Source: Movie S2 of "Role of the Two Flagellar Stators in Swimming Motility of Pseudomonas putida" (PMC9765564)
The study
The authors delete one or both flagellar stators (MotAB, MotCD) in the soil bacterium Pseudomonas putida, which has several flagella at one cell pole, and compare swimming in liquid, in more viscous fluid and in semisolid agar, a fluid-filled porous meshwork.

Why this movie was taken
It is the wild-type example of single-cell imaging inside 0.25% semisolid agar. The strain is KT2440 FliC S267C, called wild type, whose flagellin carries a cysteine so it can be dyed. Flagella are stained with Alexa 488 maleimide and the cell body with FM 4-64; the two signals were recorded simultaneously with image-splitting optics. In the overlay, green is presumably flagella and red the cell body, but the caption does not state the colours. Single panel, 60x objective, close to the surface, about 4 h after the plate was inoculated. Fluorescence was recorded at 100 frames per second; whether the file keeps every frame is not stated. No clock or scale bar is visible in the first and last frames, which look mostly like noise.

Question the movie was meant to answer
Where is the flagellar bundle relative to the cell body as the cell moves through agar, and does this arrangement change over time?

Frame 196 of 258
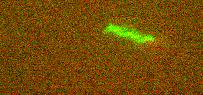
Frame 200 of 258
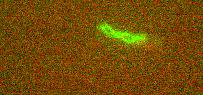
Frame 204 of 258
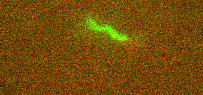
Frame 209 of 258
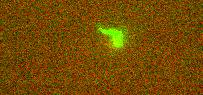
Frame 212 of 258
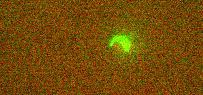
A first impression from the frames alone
The body moves past a bundle base that has already stopped, which cannot be coasting. Seen (per notes): from about frame 205 the body-side end of the bundle hardly moves, while the faint FM 4-64 patch keeps retreating by about a body length and ends up beside the bundle. By frame 209 the flagellin is folded almost at a right angle. Established: a bacterium has no useful inertia, so the body cannot glide on after thrust ends, and something must drive this displacement. Inference: filaments still anchored at the pole may keep pulling or twisting while the distal bundle is held by drag or agar, which would compress and buckle the tuft. Alternatively, the body may be levered round its flagellated pole. The stopped 'base' may also not be the true attachment point but a bend sliding along the filaments. Each option gives a different mechanical start to wrapping, so this short window may hold the key event.

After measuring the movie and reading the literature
Cell and flagella fold together as wrapping begins
In one bacterium filmed in soft agar, the switch from being pulled by its flagella to swimming wrapped in them begins with the body and the flagellar bundle closing on each other, the body moving about one and a half to two micrometres past the end of the bundle before the cell heads back the way it came.

What could not be settled comes first. Which side of the bundle's end the body finally occupies depends on aligning the two colour channels. This movie cannot supply that alignment: the fit gave an unphysical result, and offsets from the two mutant movies disagree. The change in relative position does not depend on it.

That change is real, in one event of one cell. The cell backs away to the left with flagella leading. At frame 205 the body-side end of the bundle stops in x, while the body stain continues at about 5 px per frame to frame 208. Between frames 204 and 208 the body shifts 15-18 px, about 1.6-2.0 um, relative to that end. In 42 other windows the same measure never exceeds 6.5 px. Planted synthetic bodies are recovered within 1-2 px and crosstalk is negligible. The "stopped" end is not wholly still: the lower edge of the fold grows downward by about 9 px.

The first reader is right that this is not coasting; inertia is negligible at this scale (established). A fixed outside anchor is not supported. While the body moves 13 px left, the bundle's centroid moves 11 px and its far end 16 px right, and the bundle shortens by about 40%. Such opposed motion occurs in 0 of 42 other windows. By frames 211-212 the flagella arch over the body, and the cell leaves to the right at about a quarter to a third of its earlier speed. The simplest reading is the pull-to-wrapped transition, folding near the flagellated pole. Hook position, motor torque, rotation and force balance are untested.

The transition is known. In liquid, P. putida starts wrapping by bending its bundle close to the pole (PMC5711944); simulations give buckling above a torque threshold (PMC9021275); in Salmonella in agar a flipping filament turns the body the other way (PMC5703839). The source paper's Fig 4D draws opposite arrows for pull and wrap, without comment.

What remains is the direction. In liquid the turn was centred on zero; here the cell reverses, which would imply a body flip if wrapped cells swim pole first. Simulations with a pause give 135-140 degrees. The count is weak: reversal in 1 of 3 transitions, not in the deltaMotAB (S3) or deltaMotCD (S4) cell; S4 closes without reversing, and S3's body track is too noisy. Registered channels, faster imaging and turn angles sorted by transition would decide it.

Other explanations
(1) Channel offset, bleed-through or faint centroid creates the relative shift: under 5%. A fixed offset cancels, and 0 of 42 other windows reach it. The offset does limit the claim about final side: with the S3, S4, zero or wrapped-centred offset the body lies about 3-10 px left of the hinge at frame 208; a leftward offset of about 10 px or more, not excluded by the failed fit, would put it level with the hinge.
(2) Tilt out of the focal plane foreshortens body and bundle: about 15% as the main cause. The wider blur from frame 212 shows some depth change. Tilt alone does not readily explain opposite motions of body and bundle.
(3) Distal bundle held by agar, body reeled in: about 10-15%. The far end is not fixed; it moves 16 px towards the body, but a slipping or soft hold is not excluded.
(4) Locked-hook flip as in Salmonella (PMC5703839): about 10% as driver. It predicts opposite body and filament rotation, but follows a CCW-to-CW switch; here the cell was already being pulled. Filament rotation is not resolved.
(5) Bend sliding along filaments while the attachment moves with the body: not separable from a hinge at the pole.
Rivals overlap and need not sum to one.

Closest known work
Nearest: PMC5711944 (opened), same species and label in liquid. Pull-to-wrapped starts with strong bending of the bundle close to the pole, then coiling. Same event. Left as new: frame-by-frame opposed motion of a stained body and the bundle in agar, and a reversal (1 of 1 here) where turns in liquid were small and centred on zero.
PMC9021275 (opened): simulation; buckling and wrapping above a torque threshold, and turn angles peaking at 135-140 degrees for pull-pause-wrapping, so a large turn is already predicted when a pause intervenes.
PMC5703839 (opened): Salmonella in soft agar; filament flips from its proximal end and a free body turns the opposite way. Same counter-motion; other organism and trigger.
PMC12820085 (opened): flexible hook needed for wrapping; proximal folding in simulations.
PMC12205082 (opened): P. putida turn angles in agar peak at 180 degrees, not sorted by mode transition in the passages read.
PMC13507469 (opened): no turn assigned to this transition in the passages read.

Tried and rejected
Channel offset fitted from this movie: failed, unphysical lever. Offset from S4 and S3: they disagree, so neither was adopted. Registration-free faint green from the body: visible beside the tip in averages, could not be followed through the fold. Red loss under bright green: at most 2.5 grey levels. Fixed anchor at the far end: rejected, it moves. S3: bundle folds, but the red centroid jumps by about 13-20 px, too noisy to time a body step. S4 frames 246-264: body y from 140 to about 131 while green goes from about 111 to 127; the cell then leaves sideways and later upward, without reversal.

